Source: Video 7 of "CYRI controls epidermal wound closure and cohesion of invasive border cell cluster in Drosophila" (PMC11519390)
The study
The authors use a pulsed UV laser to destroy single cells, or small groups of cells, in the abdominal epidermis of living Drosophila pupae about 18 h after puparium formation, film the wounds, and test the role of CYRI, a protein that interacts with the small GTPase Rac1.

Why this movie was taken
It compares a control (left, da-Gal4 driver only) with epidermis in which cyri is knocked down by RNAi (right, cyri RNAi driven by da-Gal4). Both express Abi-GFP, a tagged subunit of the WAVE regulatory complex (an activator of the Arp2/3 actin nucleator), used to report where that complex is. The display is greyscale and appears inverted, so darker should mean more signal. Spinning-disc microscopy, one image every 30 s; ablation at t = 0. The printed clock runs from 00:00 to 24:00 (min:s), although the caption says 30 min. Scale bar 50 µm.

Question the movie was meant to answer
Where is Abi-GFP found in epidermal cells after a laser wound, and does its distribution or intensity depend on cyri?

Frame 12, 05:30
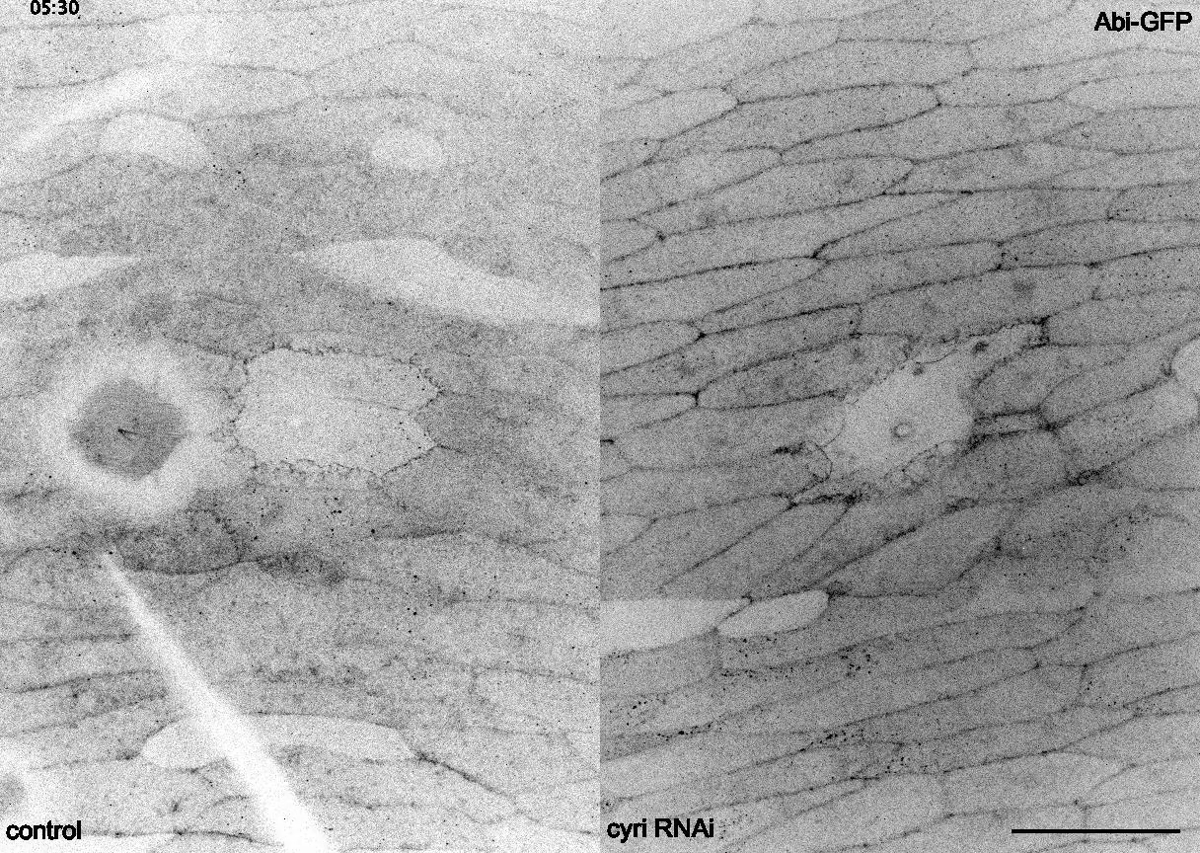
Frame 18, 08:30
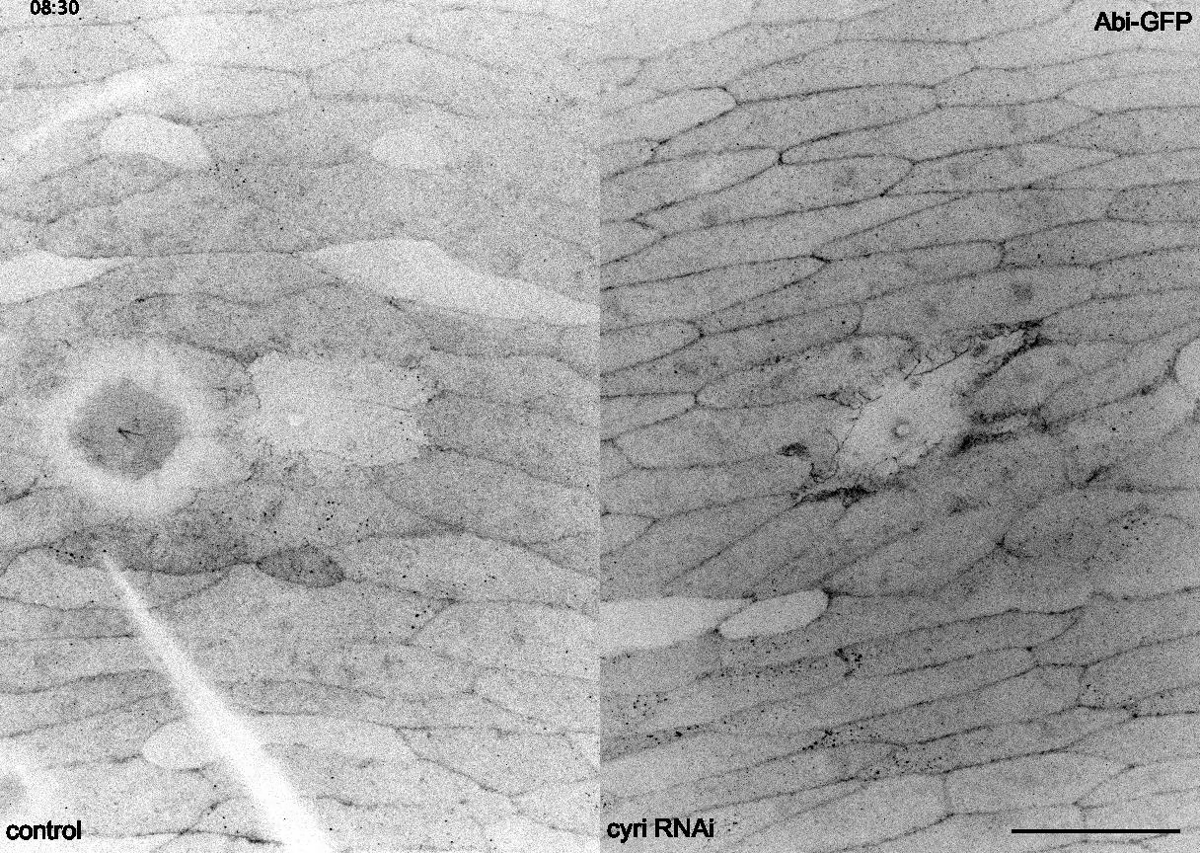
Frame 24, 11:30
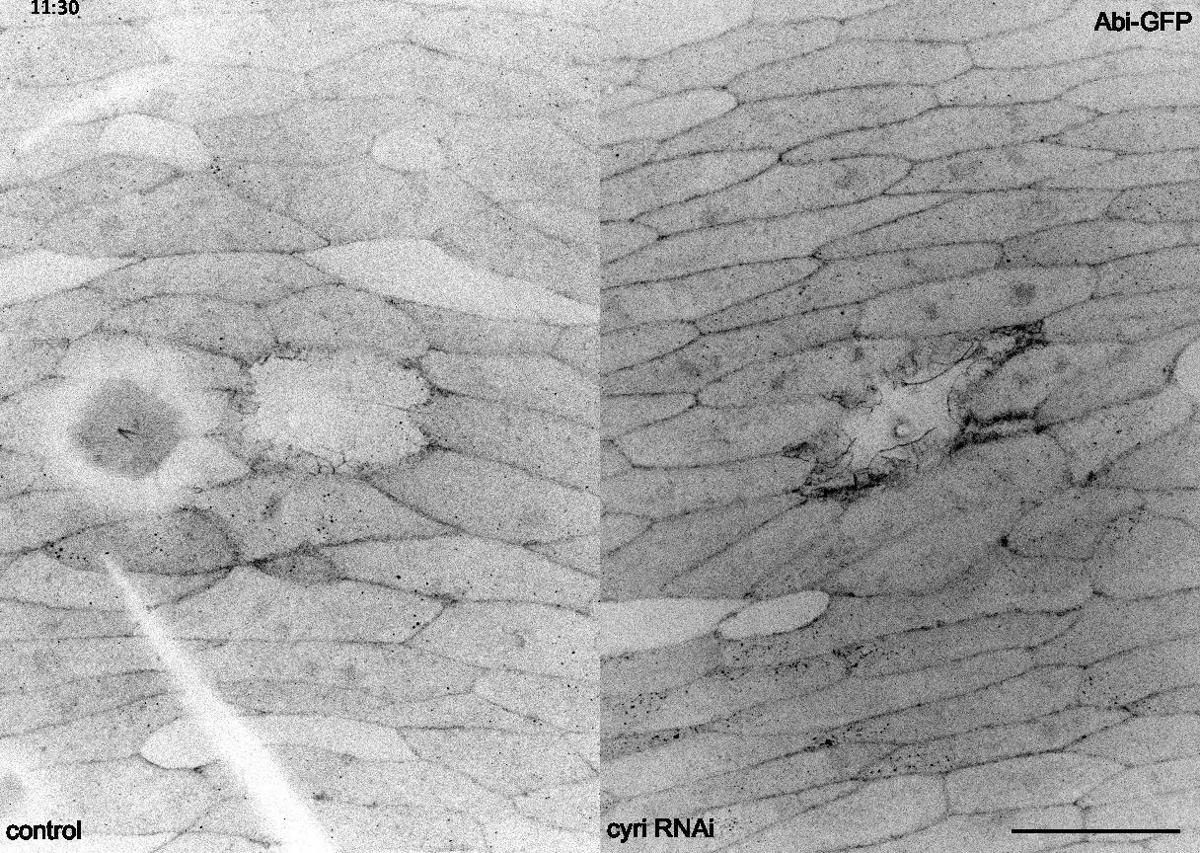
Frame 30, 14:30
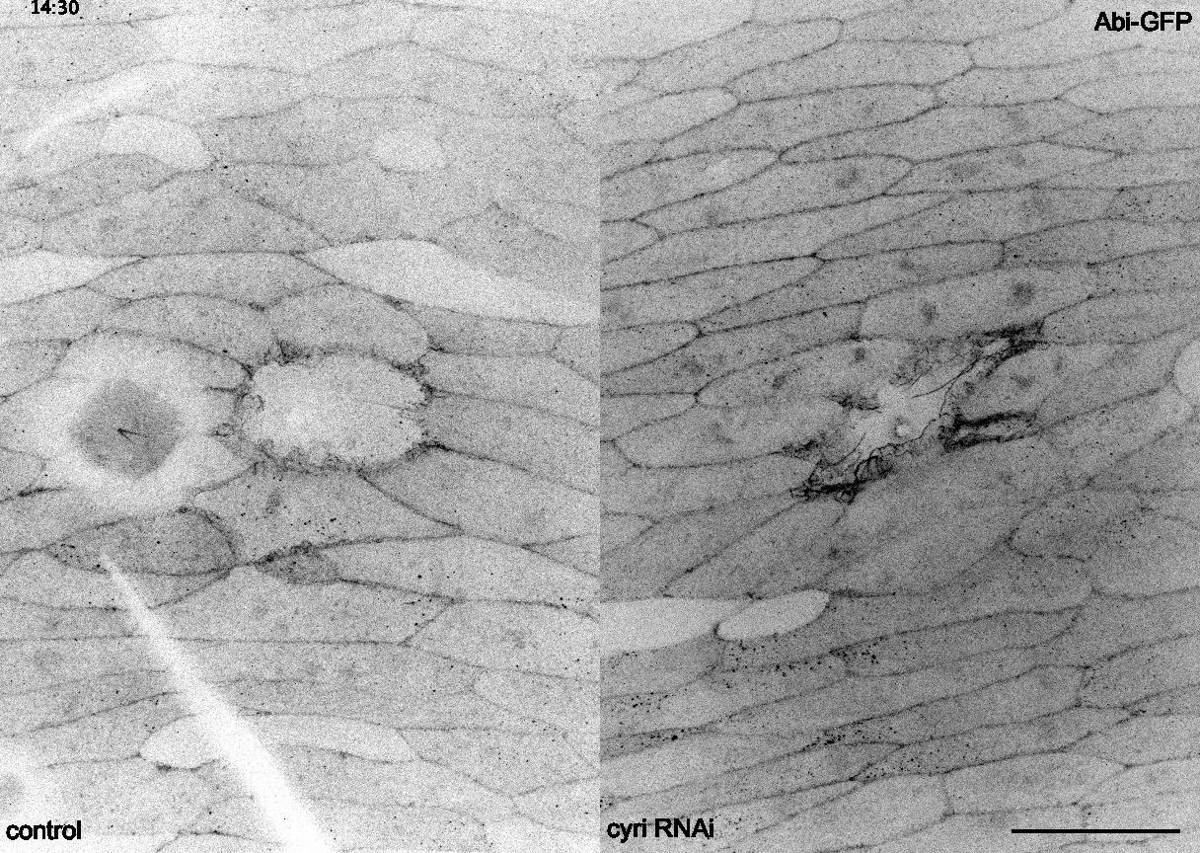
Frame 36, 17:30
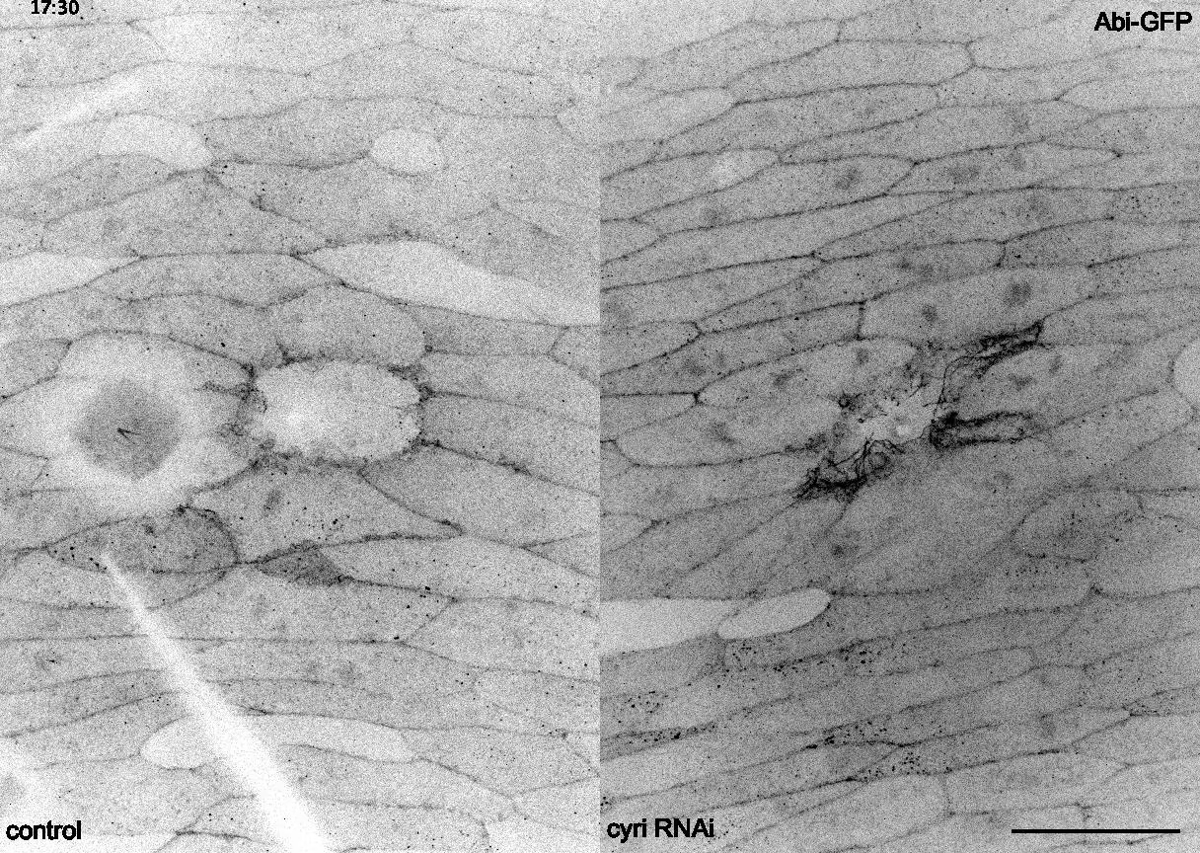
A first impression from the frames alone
A second, larger border-free territory forms away from the edge and leaves a rounded island cell. Seen: several long borders cross this area at 03:00. By about 10:00-11:30 most are gone, and one is reduced to a dark stump. From about 13:00 a curved outline extends from near the stump, and by about 19:00 it outlines much of an oval island with darker cytoplasm and more puncta than the smooth area around it. The notes track border loss mainly beside the gap, so this is further out. Inference: cells behind the edge may join the same syncytium, while an unfused cell rounds up because tension on its borders has changed. The cytoplasmic difference would fit an intact barrier. A local focus change is the main alternative.

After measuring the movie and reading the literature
Cell outlines fade beside wound; island pre-exists
In one cyri-knockdown wound, the Abi-GFP line between cells just behind the wound really does fade over about ten minutes, but most of it leaves a faint trace and the 'rounded island' is an ordinary cell already outlined at the start, so cell fusion is possible but was not tested.

Fusion, the first reader's explanation, needs a membrane label in depth or a cytoplasmic mixing test. Neither exists in these files, so it remains untested. What follows is one wound in one animal.

The fading is real. Of six borders in or around the territory below the wound, two lose most of their Abi-GFP. The long diagonal one falls from 41 to about 10-14 grey levels between about 5 and 13 min, while the territory's lower edge, the island's outline and four of five distant borders hold theirs. Drift is negligible and brightness steady.

'Border-free' overstates it. In fixed-position averages the middle of that border keeps a faint line, about a quarter of its peak, to the last frame; only its right end reaches background.

The island is not new. The same cell is outlined in the first frames. Its left edge dims, shifts roughly 3-5 um and brightens again while its corner smooths. Its dark, punctate half is darkest at time zero and its other half matches the smooth area, so it gives no evidence of a barrier.

The most useful comparison is Video 6, another reporter in another cyri-knockdown wound. Of five near-wound borders with usable signal, three fade to 37-49% of their first value; two of these return fully or nearly so and one partly, by about 30 min. The other two fade only slightly and return (visible). So fading of a cortical reporter near a wound need not mean lost membrane. But this comparison also cuts the other way: none of the five reaches background, their fall is shallower, and the present border does not recover by 24 min, when the movie ends. The control half of the present movie dims earlier and recovers. Videos 3, 4 and 5, judged by eye at lower resolution, show pale wound-edge cells with outlines kept and no clear merged territory.

Fusion is a close rival. It is established in the pupal notum, in the first three to four rows and sometimes within 10 min, and in larvae. The lasting loss at one end and the smoothed corner fit. The three cells' cytoplasm converges, but an unfused neighbour has nearly the same level, so this does not discriminate.

I put reporter fading or border remodelling without demonstrated fusion at 50%, fusion at 40%, focus at 10%. I found no discussion of it in the source paper: Fig. 5J crops this wound, and Figs. 4, 5 and S3 measure protrusions, intensity and wound area. Nothing here can be attributed to cyri.

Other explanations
1) Wound-induced fusion (syncytium), about 40%. Needs a mixing or membrane test: not runnable. For: common in fly epidermis, first three to four rows, some within 10 min; selective, patchy loss, lasting to the end of the movie; one segment at null; corner smoothing. The three cells' cytoplasm converges (c1 142-152, c2 133-141, c3 132-134 early; 128.6-128.8 at frames 22-24). Against: an unfused neighbour across border C reads 133, so convergence is not diagnostic; c3 hardly changes; c2 diverges again later (135-145), where its boxes catch dark blobs; wound-edge cells also go pale in Videos 3-5 with outlines kept; residue of A. Dark blobs could be nuclei; unproven. 
2) Local focus or tilt change, about 10%. Needs z-stacks: not runnable. For: one displayed plane, cells being pulled; faint residue. Against: left part of C and island outline stay sharp 10-20 um away; drift <=0.4 px. The fading of the right part of C partly weakens that argument. 
3) Unfused island rounding behind an intact barrier: the proposed test (outline already present at the start) came out against it, and half its cytoplasm matches its surroundings. It stays a bounded cell, compatible with 1 and with the best reading.

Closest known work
Nearest: PMC13597085 (opened). Pupal notum: about half the cells near a wound fuse; border breakdown in the first three to four rows, mostly within 1 h, some within 10 min; shown by cytoplasmic GFP mixing; gradual border loss, then rounding. Same: timing, rows, gradual loss. Differs: notum, junction markers, mixing proven; here abdomen, Abi-GFP, cyri RNAi, no mixing test. What is left as new: only the place and reporter, in one wound. 
PMC479041 (opened): larval wounds; margin and more peripheral cells fuse; satellite syncytia occasionally seen. Hours, fixed tissue. 
PMC6352908 (opened): review; multinucleate cells near wounds in larvae, pupae and adults. 
PMC9076686 (opened): cited by the source paper for this wound model; my fusion and border word searches returned no epidermal syncytium passage. 
PMC7860123 (abstract only): adult wound syncytium. 
PMC4558245: not available.

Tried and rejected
Island as a new outline: rejected. Dark cytoplasm as a barrier sign: rejected. Bleaching or drift: rejected. Cytoplasmic convergence as proof of fusion: rejected. My own earlier claim that a Video 6 upper-right border fell to null and returned: withdrawn; at fixed geometry it is weak throughout (7.9, 1.9, 4.8) with the peak at the search edge. Path tracing alone: positive bias, nulls up to 13 and one null catches the residue of A, hence checks. In a check one null line read 7-20 at the search edge from a neighbouring border and was not used. Misplaced lines ignored: control 'left lower' and 'above', Video 6 'far2'.

